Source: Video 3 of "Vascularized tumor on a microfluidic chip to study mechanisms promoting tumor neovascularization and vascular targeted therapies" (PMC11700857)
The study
The authors culture human umbilical vein endothelial cells with spheroids of patient-derived metastatic renal cell carcinoma in a collagen-filled chip. Two parallel perfused channels, 100 µm wide, are lined with endothelial cells; spheroids sit at random places in the surrounding gel. They use the chip to study tumor vasculature and test drugs.

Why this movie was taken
It is part of the test of vessel function. At day 15 of co-culture, fluorescent beads 10 µm across, standing in for blood cells, were injected through a port into the lower channel and imaged by spinning-disc confocal microscopy. This is the tracking version: bright spots are beads, and lines are their tracks, coloured by mean velocity (printed bar, blue 1 to red 30 pixels/frame). Magenta circles appear to be the tracker's detection marks (not explained). Cells and spheroid are not displayed, and channels are not labelled. Single panel; no clock or scale bar. Whether the endothelial cells are wild type or PSMA-overexpressing is not stated.

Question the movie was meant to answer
Where do injected beads go in the chip, how fast do they move, and do they stop anywhere?

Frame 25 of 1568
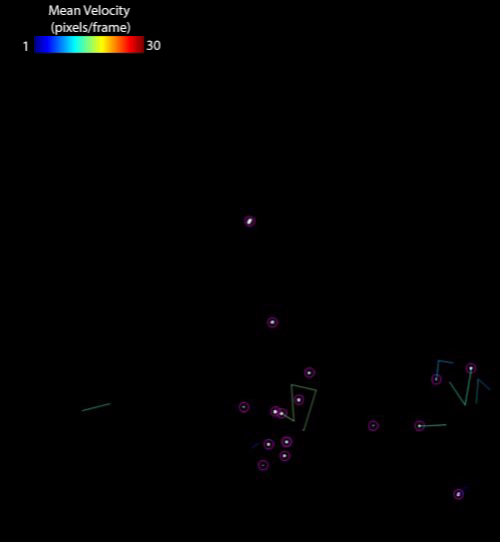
Human endothelial cells line two perfused channels in this chip. The study's companion recordings of this same field show what is hidden here: a renal carcinoma spheroid about 0.9 mm wide lies between the channels and spreads across the middle of the injected one, and endothelial sprouts from both channels reach into the collagen and up to its surface. Renal carcinomas commonly secrete VEGF, which drives such sprouting. A sprout carries flow only once its lumen is open and joined to a perfused channel. The injected beads test this: at 10 µm they are slightly wider than a red cell but rigid, and too large to percolate through typical collagen pores, so travel outside the channels would suggest open lumens, or else gaps in the gel or wall.

Beads have already entered the system. About sixteen are detected, mostly in a loose cluster where the spheroid overlies the injected channel, with a second group upstream. Two sit apart inside the spheroid's outline, the farther one beside an endothelium-labelled strand near its opposite edge, so a route into or over the tumour may already be open; their arrival is not seen and their depth is unknown. Flow is probably carrying some beads, since several short tracks have low to middling mean velocities. The sharp zigzags are more likely tracker links between different beads than real reversals, so those speeds are doubtful.

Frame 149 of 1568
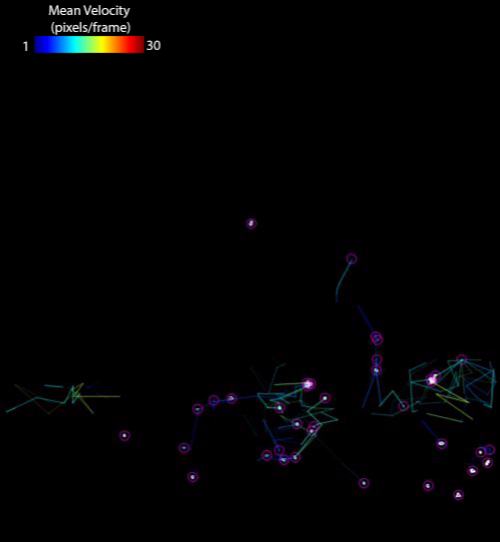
Flow now carries beads along a broad band, the injected channel, and some leave it for side paths. Speeds in the band are mostly low to middling with a few faster tracks, but crossing zigzags still make individual values and direction doubtful.

Where the channel meets the spheroid's upstream margin, beads line up single file toward the opposite channel with slow tracks, and some keep nearly the same positions, so they are probably lodged or creeping. In the companion recordings an endothelial sprout leaves the channel wall here. Farther along, a bead moves up the spheroid's margin on a smooth curve, covering about 160 µm in some fifteen frames, and stops at the spheroid's shoulder, which I will call the trap. Beads also settle behind it on the same line, so a narrow path follows the tumour surface, probably a vessel, though a cleft beside the spheroid could look similar. A second slow file leaves the band on its other side.

Of the two beads first seen apart in the spheroid, one has stayed put and the other has gone. Several beads beyond the channel's far wall also stay fixed, where the companion recordings show endothelial sprouts, so they probably sit in blind ends.

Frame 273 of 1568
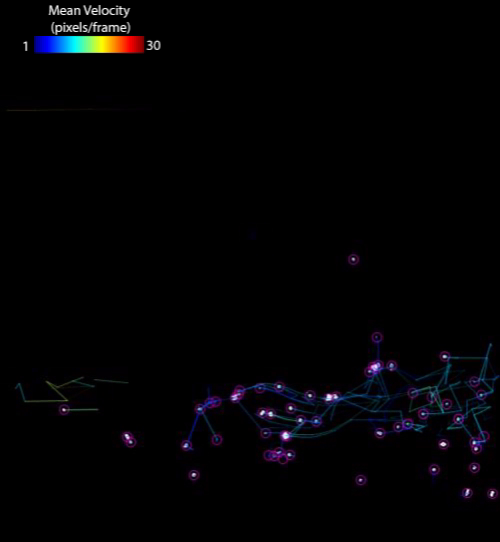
At least one bead has reached the opposite channel, but not from the gel: it is first seen near that channel's upstream edge, then runs nearly its whole visible length (about 1.6 mm) in some 35 frames and leaves. It slows steadily, from roughly 100 to 25 µm per frame. Its drawn track begins only mid-field because the tracker missed the faster start, so entry from outside the field fits better than a bridging vessel.

Flow in the injected channel is dying down as well. Beads there move along smooth, parallel curves toward the same end, slow enough to follow, which suggests laminar flow; farther downstream they are faster. From about frame 200, held beads on both sides of the channel drift back toward it, some by over 10 µm. The farther bead in the spheroid joins this shift and then disappears. Such shared recession suggests that channel and gel relax as pressure falls, so sprout and spheroid beads are only loosely wedged.

Meanwhile beads pile up at the mouth of the side file by the spheroid, suggesting a lumen too narrow or resistant for rigid 10 µm beads. The bead at the trap has stayed there. Several outlying beads remain held.

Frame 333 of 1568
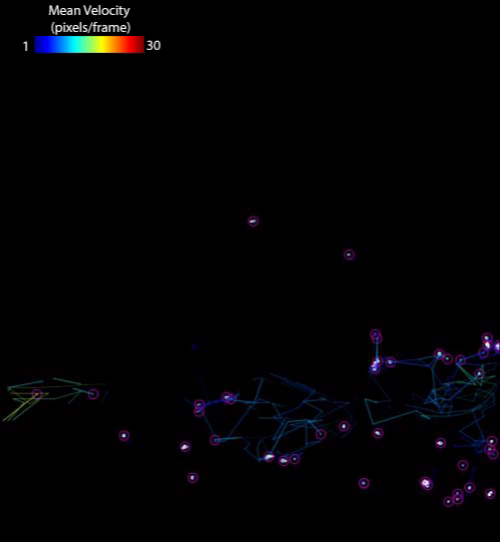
A pressure pulse hits the injected channel near frame 311. Before it, the middle stretch carries slow, steady traffic, including a bead clump creeping along one edge. Then, within a few frames, held beads on the two sides of the channel move apart by about 10 µm, undoing their earlier inward drift, and the slow beads are swept away. The stretch looks emptied, probably because beads now cross it faster than the tracker links them. Opposite shifts on the two walls are hard to explain by stage drift and probably mean that the soft collagen yields as the channel distends; fresh injection at the port is a likely source, but nothing here reports it.

Beads in side paths answer the same pulse. In the spheroid, a bead reappears where one had drifted away earlier, at the moment of the pulse, so it was probably pushed back along its lumen. At the spheroid margin, the side file now holds a second bead at its far end, linked by a short track to the pile at its mouth. The path is therefore passable, but beads stop at about the same place, which fits a blind-ended or narrowed lumen. More beads gather in the sprouts beyond the injected channel. No further bead is seen in the opposite channel.

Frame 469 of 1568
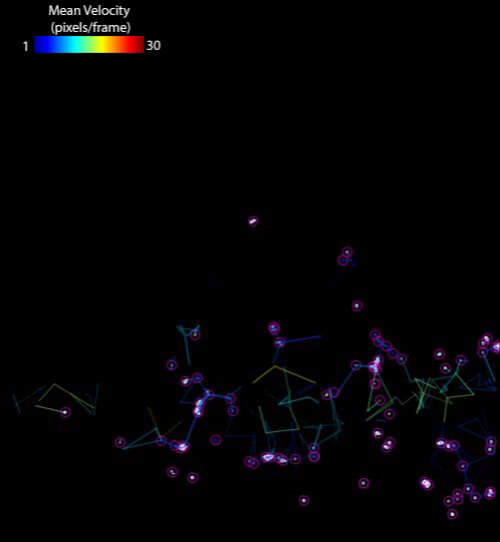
Flow in the injected channel stays brisk after the pulse: tracks in the middle stretch are sparse and more often middling, as expected when beads pass too quickly to be linked. The system is now sending beads from this band into the spheroid at several points. In its downstream half, beads appear well beyond the channel edge early in the interval and again later, and most small steps there lead back toward the channel. That fits a lumen or cleft into which beads are driven and from which they drain. Mid-field, a second route inside the spheroid's outline fills late, and beads cluster at its far end.

At the older side file by the spheroid margin, beads stack one behind another from the fixed tip, growing from one or two to five along a slanting line. Queuing behind an obstruction fits a narrow or blind-ended endothelial lumen better than a wide gel crack. It also suggests the tip is fed by a separate branch, so I doubt my earlier link from the mouth pile.

At the spheroid's shoulder, a second bead joins the trap and stays. One bead is detected briefly in the opposite channel, upstream, with none in the gel between it and the spheroid.

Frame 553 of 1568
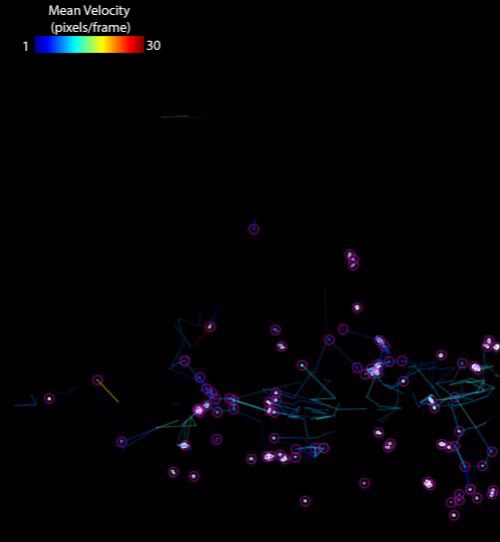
Flow in the injected channel becomes denser but slower: after a small outward shift of held beads near frame 505, the middling-speed zigzags of the middle stretch give way to many roughly parallel, lower-velocity tracks, and a loose bead group drifts along together. Some held beads then recede slightly toward the channel, so falling pressure explains the slowing better than clogged branches alone.

At the older side file, the spaced queue has packed into a tight cluster at the tip. However, a slow track now continues past that tip, and a bead later sits at its far end. If that link is real, the lumen is narrowed rather than blind-ended, which revises my earlier reading. A bead appears briefly still farther toward the opposite channel, but its track suggests it fell back. The trap at the spheroid's shoulder gains a third bead.

Two beads cross the opposite channel, both from its upstream side. One covers most of the visible length at about 100 µm per frame. The other slows, stops and steps briefly backward at frame 505, just as the injected channel's held beads shift, then runs on and leaves. Pressure therefore seems to be shared between the channels, by a path this movie does not show. Again no bead crosses the gel.

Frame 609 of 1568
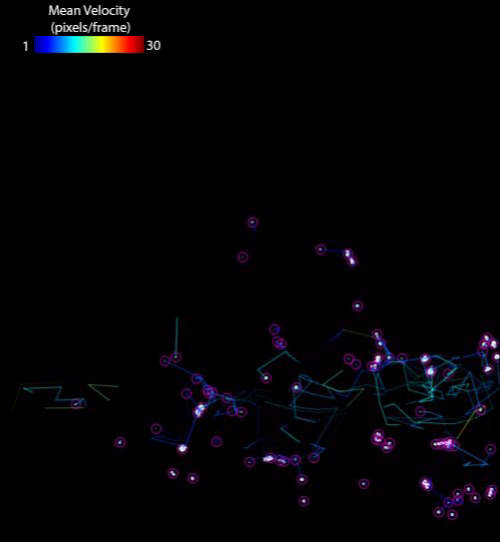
The injected channel keeps moving beads toward its downstream end while side paths hold theirs, with held beads near the channel slowly receding, until another pressure pulse near frame 604. Before it, a bead clump passes the mouth of the older side file without joining the pile there, and seems to speed up afterward. Farther downstream, beads move faster and leave the field, so the main lumen remains open despite the clogged branches.

Then held groups change together. Beads on opposite sides of the channel jump apart by roughly 5 to 8 µm, as if the channel distends against soft collagen. At the trap on the spheroid's shoulder, a bead appears about 100 µm to one side on a slow track from the cluster, so beads can leave the trap into the spheroid. The two beads past the older file's tip leave their places, and one is next seen a short step away, so they were probably moved along. The file's mouth pile loosens, and beads pack suddenly into a cluster on the channel's far wall. Lodging is therefore partly reversible, probably through wedging rather than firm adhesion to endothelium.

No bead appears in the opposite channel.

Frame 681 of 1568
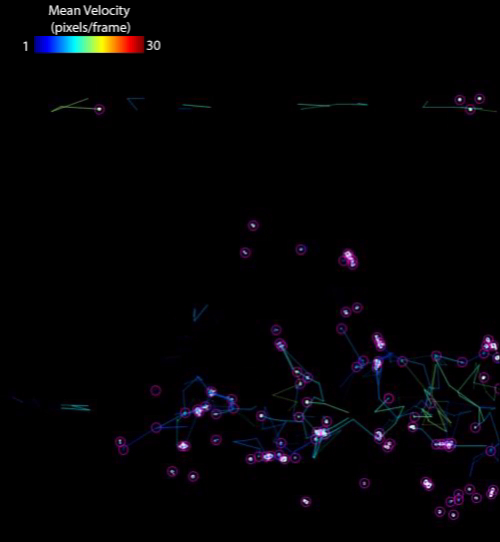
The opposite channel now carries a burst of beads. It is empty until about frame 649; then beads appear along its whole visible length and run toward the downstream end, at first over 100 µm per frame. Near frame 658 several nearly stop, just as held beads by the injected channel shift outward, and then they run on. Tracks that double back are partly tracker links between beads moving too fast to follow. No bead bridges the gel beside it, so entry from outside the field, perhaps through a connected port, explains the burst better than many vessel crossings.

The path along the spheroid margin does conduct. Beads again sit past the older file's tip, and a faint bead is followed from there almost to the trap over about fifteen frames before it is lost at the cluster, which then looks larger. Another bead that had left the trap creeps on and settles inside the spheroid's outline, about 170 µm away. This fits one narrow lumen feeding both sites and continuing into or over the tumour.

In the injected channel, more middling speeds return. A clump, apparently the same one, slides downstream past a held group that stays put, so mobile and lodged beads coexist.

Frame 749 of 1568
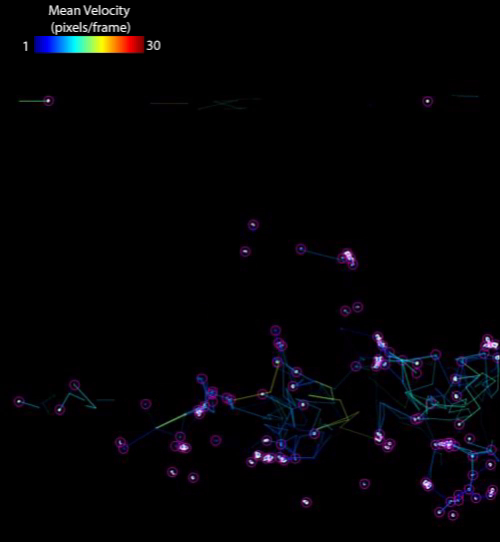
The opposite channel shows coherent downstream flow with brief interruptions. Three beads in a triangle travel most of its visible length, loosely keeping formation. Near frame 692 they stop and step back together, then run on and leave. Two later beads do the same near frame 744. At both moments held beads beside the injected channel shift outward, so each pressure pulse there seems to halt or reverse the opposite channel for a few frames. The formation fits an open lumen, and none of these beads crosses the gel, which again favours entry from outside the field.

In the injected channel, the mobile clump leaves the mid-field and beads reappear toward the downstream end, so through-flow continues past the lodged groups. On the side away from the opposite channel, new beads and slow tracks step from the channel toward the outlying group, which lies over endothelial sprouts in the companion recordings, suggesting that a branch feeds it, though some links may join stationary beads.

A short slow track points from the trap toward the older file, weakly supporting their connection. The slow link between the trap and its long-held neighbour in the spheroid is doubtful now, since beads occupy both ends throughout.

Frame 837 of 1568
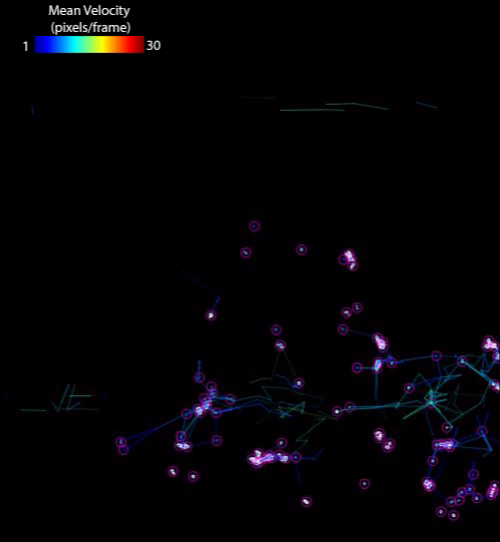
The injected channel is running short of moving beads while the side paths keep theirs. A clump, or possibly two, appears upstream and then mid-field before being lost, and by the end few free beads remain in the middle stretch. Two there follow nearly parallel tracks toward the downstream end, so flow persists and probably supply has dropped. Meanwhile, the row along the channel edge away from the opposite channel has packed tighter, probably catching passing beads where flow near the wall is slow.

Inside the spheroid's outline, one bead stays nearly still deep in the route used earlier, while a second appears nearer the injected channel at about frame 793 and creeps back toward it by some 80 µm. The track joining them is a false link, since both are present at once. The backward creep suggests a lumen or cleft draining slowly as pressure falls, and not necessarily flow from the opposite channel.

A bead again sits past the older file's tip and stays, so passage there remains slow. The trap holds. In the opposite channel, beads run downstream, nearly stop near frames 771 and 816, and run on, without any visible crossing.

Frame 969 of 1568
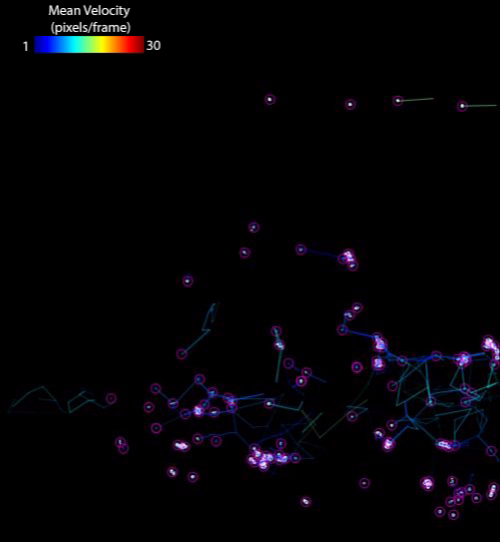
Flow in the injected channel slows until another pressure pulse near frame 926 revives it. A clump slides into mid-field early and is lost, and beads then creep along smooth paths. At the pulse, held beads on the two sides jump apart by about 5 to 8 µm, and beads pass faster than they can be followed. Some of them pack into a new cluster along the edge facing the opposite channel, while the row on the other edge broadens, so the walls or branch mouths keep catching beads.

The route inside the spheroid's outline behaves like a lumen that fills by pulses and drains between them. The creeping bead continues back to about the channel edge by frame 890; a different bead is held there until the pulse. At the pulse, beads appear suddenly farther in, and they then drift back toward the channel along similar bent paths. Repeated use of one route suggests a narrow vessel or cleft, and elastic recoil of the tissue would explain the return without flow from the opposite channel.

The opposite channel is empty until near frame 965, when beads appear along its length and trail straight, middling-speed tracks, again favouring entry from outside the field. The trap holds.

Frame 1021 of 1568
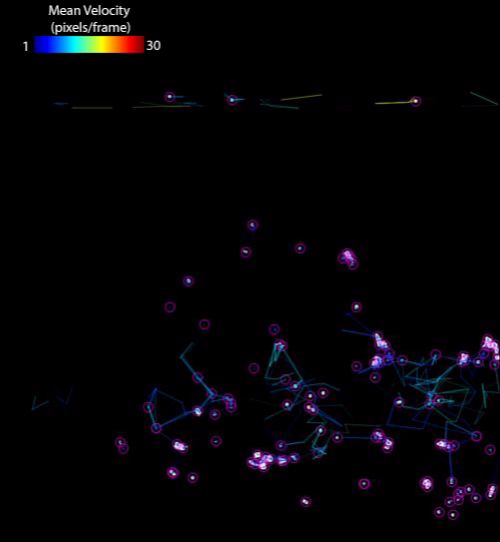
Flow in the opposite channel runs downstream but is checked by each pulse in the injected one. The row of four beads moves quickly toward the downstream end; near frame 976 several nearly stop and drift back, then run on. Near frame 1012 the next beads do the same, one of them coming back almost to where it had been. Both moments coincide with small outward shifts of held beads beside the injected channel. This fits an open lumen with a steady downstream drive briefly opposed by shared pressure. No bead visibly crosses to it through the gel.

In the injected channel, beads gather mid-field while the downstream end falls nearly silent after a last bead there, so supply has returned but through-flow is probably sluggish. Tracks fan between the channel and the mid-field side route in the spheroid, suggesting beads enter or leave its mouth, though some links may join different beads.

The reverse-flow route's track now reaches the channel edge, where beads were already held, so the final link is uncertain. Faint new detections farther back could be more beads, perhaps out of focus.

One bead past the older file's tip disappears late, leaving a slow link back toward the packed cluster; the trap is unchanged.

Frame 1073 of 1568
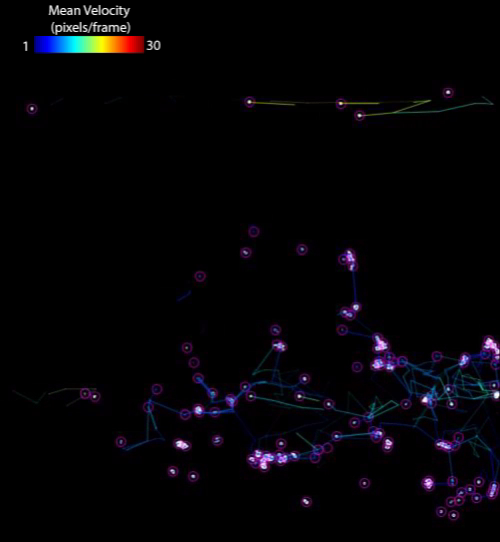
Narrow side paths pass a few more beads this interval. At the older file, the single bead beyond the packed tip becomes three, with slow tracks from the tip and another bead just behind. A slow link also spans from there to the trap, supporting one tight lumen serving both sites, although beads occupy both ends, so passage into the trap is not shown.

The reverse-flow route is used again: a held bead creeps toward the injected channel, another takes its place, and two more appear nearer the channel. That repetition fits a narrow vessel better than random drift, though its source remains hidden.

The injected channel's stalled through-flow was temporary. Beads return to its downstream end, and longer, smoother tracks form mid-field by the end, while clumps arrive upstream. In the opposite channel, beads again run fast toward the downstream end, falter, then at least three run the same way. This suggests pulses with net downstream movement, and none visibly crosses the gel.

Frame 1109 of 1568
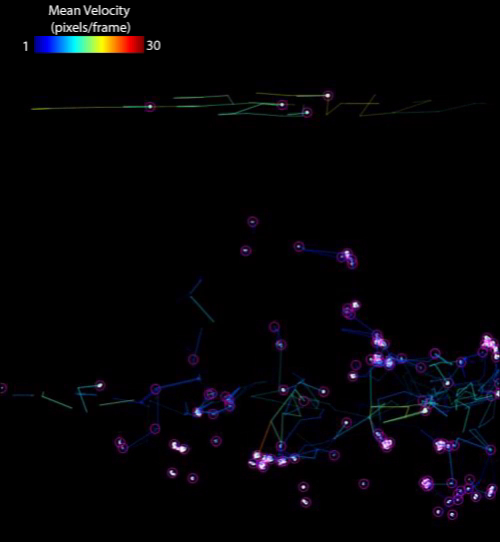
A strong pressure pulse in the injected channel reverses the opposite one. Four beads first glide toward the downstream end, slowing together; from about frame 1097 they return upstream in step, by roughly 350 µm within ten frames, then slow and by the end have begun to turn downstream again. The reversal is brief, so it does not undo the net downstream movement I saw last time.

It starts together with the jump of held beads on opposite sides of the injected channel, which move apart by about 5 to 8 µm, as in the earlier pulses that seemed to deform soft collagen. The two channels therefore share pressure, perhaps through a common outlet, the gel or fine vessels; bead movement alone cannot say which. In the injected channel, a clump appears mid-field and is lost, and several links point upstream, but crowding makes these, and one unusually fast link from a held row, doubtful.

The reverse-flow route also changes: two beads there vanish, leaving a bent track toward the injected channel, and one is later detected nearer it. Behind the three beads past the older file's tip, a bead disappears; those three and the trap cluster remain, so wedging there persists.

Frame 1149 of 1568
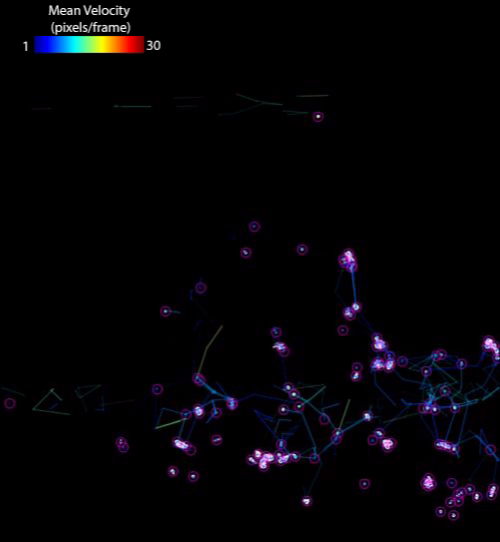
The opposite channel resumes its downstream flow: the beads that had been reversed move rapidly toward the downstream end, three keeping their triangular formation, and leave the field. A later bead runs the same way through most of the visible length, and another enters from the upstream side and follows, slowing. None reverses now. The fast run leaves almost no new track, so mean velocities probably under-report such surges.

Held beads on the two sides of the injected channel shift slightly back toward each other, as elastic collagen would after a pressure pulse. A few beads briefly appear at that channel's downstream end, so through-flow continues weakly.

The reverse-flow route in the spheroid gathers several beads, and nearly all their small steps lead back toward the channel, fitting slow drainage after the pulse. A middling-to-fast track grows outward from the channel edge beside it; it may be a bead going in or a false link.

At the spheroid margin, a bead is seen moving from beyond the older file's tip toward the trap early in the interval, so that narrow path still passes beads. The mid-field side route packs more tightly. No complete crossing is seen.

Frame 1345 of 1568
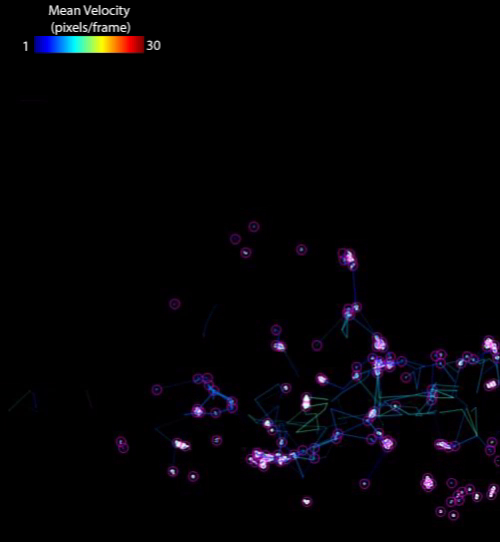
The injected channel still conducts, but it keeps losing beads to its edges, and two more pressure pulses, near frames 1162 and 1278, move its held beads apart. Mid-field traffic becomes dense, with many middling-speed tracks, then thins, while a few beads reach the downstream end. Two compact clumps then appear mid-field, their arrival unseen. The row along the edge away from the opposite channel lengthens, and beads line the facing edge upstream, probably where wall flow is slow.

Near the older file, several beads line up between the channel edge and the site beyond its packed tip, off to one side of that tip. This suggests a second narrow feeder bypassing the plug, so the site need not be supplied through the tip, as I had assumed. The trap holds.

On the route inside the spheroid, beads creep back toward the injected channel between pulses, again like slow drainage.

In the opposite channel, a slowing bead is thrown back upstream by about 270 µm at the first pulse. Later beads run its visible length smoothly and gradually slow. At the second pulse a bead at the downstream edge comes back into view by about 150 µm, then turns downstream again. One last bead passes quickly, and then the channel is empty. No crossing is seen.

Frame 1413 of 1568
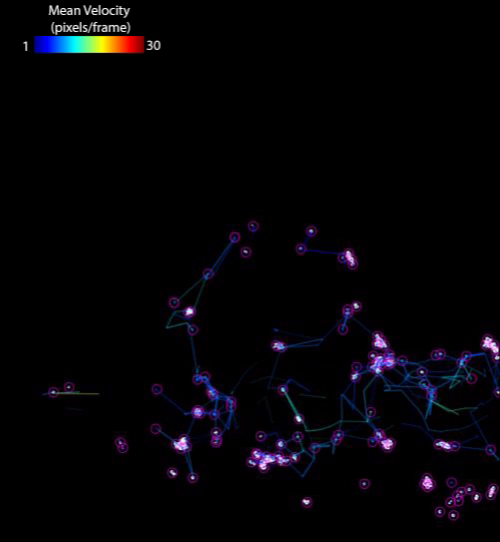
The route inside the spheroid now looks longer and busier than before. A compact clump appears there at a pressure pulse near frame 1351, when held beads by the injected channel shift apart, then edges back toward the channel and disappears, leaving a slow track that ends at the channel edge. New beads then occupy the route farther back, and after a second pulse near frame 1408 several are strung along a bent path that tracks extend to a bead long held deeper in the spheroid. Filling at pulses and draining between them fits a branching or tortuous lumen, or a cleft in the tumour, better than a through-vessel; that last link joins a stationary bead.

Beside the trap, an extra bead creeps along the spheroid's margin and settles slightly closer to the opposite channel, so some movement beyond the trap is possible. Slow links also join the mid-field side route to the site past the older file's tip, weakly supporting a second feeder.

In the injected channel, one mid-field clump follows a smooth arc downstream, traffic thins, then fast, straight tracks appear at the downstream end, so flow there is still pulsatile. The opposite channel stays empty.

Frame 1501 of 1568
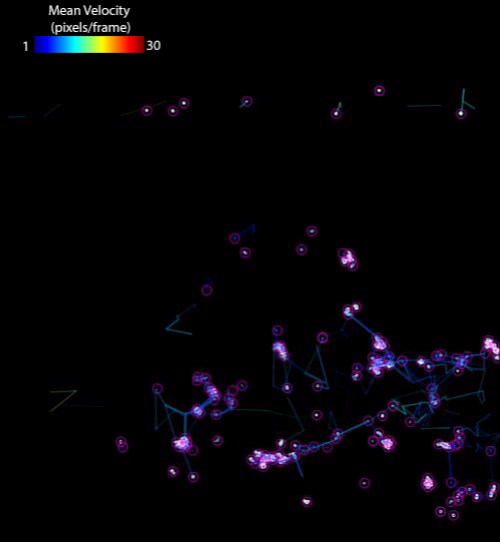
The injected channel keeps losing beads to its side paths. A clump mid-field shifts toward the edge facing the opposite channel, and soon afterward the packed group in the mid-field side route lengthens, so the clump was probably caught at that branch mouth. Along the other edge, slow to middling tracks run from mid-channel to the long row, as if stragglers drift in and stop there. A slow link now also joins a held group at that edge to the outlying beads, weakly supporting a feeder branch. Downstream, a few beads pass, then none, so through-flow is faltering again.

The route inside the spheroid loses its clump early and keeps a few beads, which mostly creep toward the injected channel between pulses.

The opposite channel refills from its upstream end: two beads run its visible length between about frames 1444 and 1459, slowing as they go. The next is set back by about 110 µm near frame 1466, as held beads by the injected channel shift apart, and then runs on. By the end seven are strewn along the channel and moving downstream. None is seen crossing the gel and the trap stays full, which again favours entry from outside the field over vessel bridging.

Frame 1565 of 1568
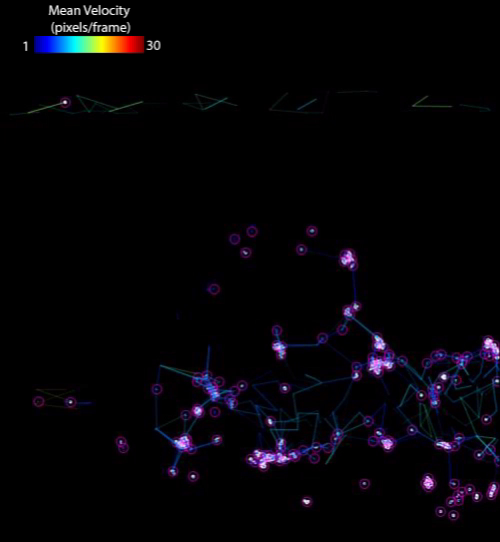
The opposite channel is still driven toward its downstream end and still checked by pulses. Its row of beads moves that way, then near frame 1509 the beads stop and step back together by about 110 µm, just as held beads on the two sides of the injected channel shift apart, and then they run on and leave. Fresh beads enter from the upstream side afterward and run the visible length, until one is left. A shared reversal tied to a pulse fits an open lumen whose pressure is coupled to the injected channel.

The injected channel gets another supply of beads: a few reach its downstream end early, disappear, then two appear late, while faster links multiply upstream, though their crossings are unreliable. The long edge row and mouth piles persist.

New detections fall between the mid-field side route and the site past the older file's tip, the latest closer to that site. With a slow link, this modestly strengthens the case for a connecting narrow lumen. A slow link from there to the trap reappears, but both ends stay occupied.

To the end, then, beads travel in both channels and lodge in sprouts and in or on the spheroid, but no bead is seen in the gel next to the opposite channel, so none is seen completing a crossing.

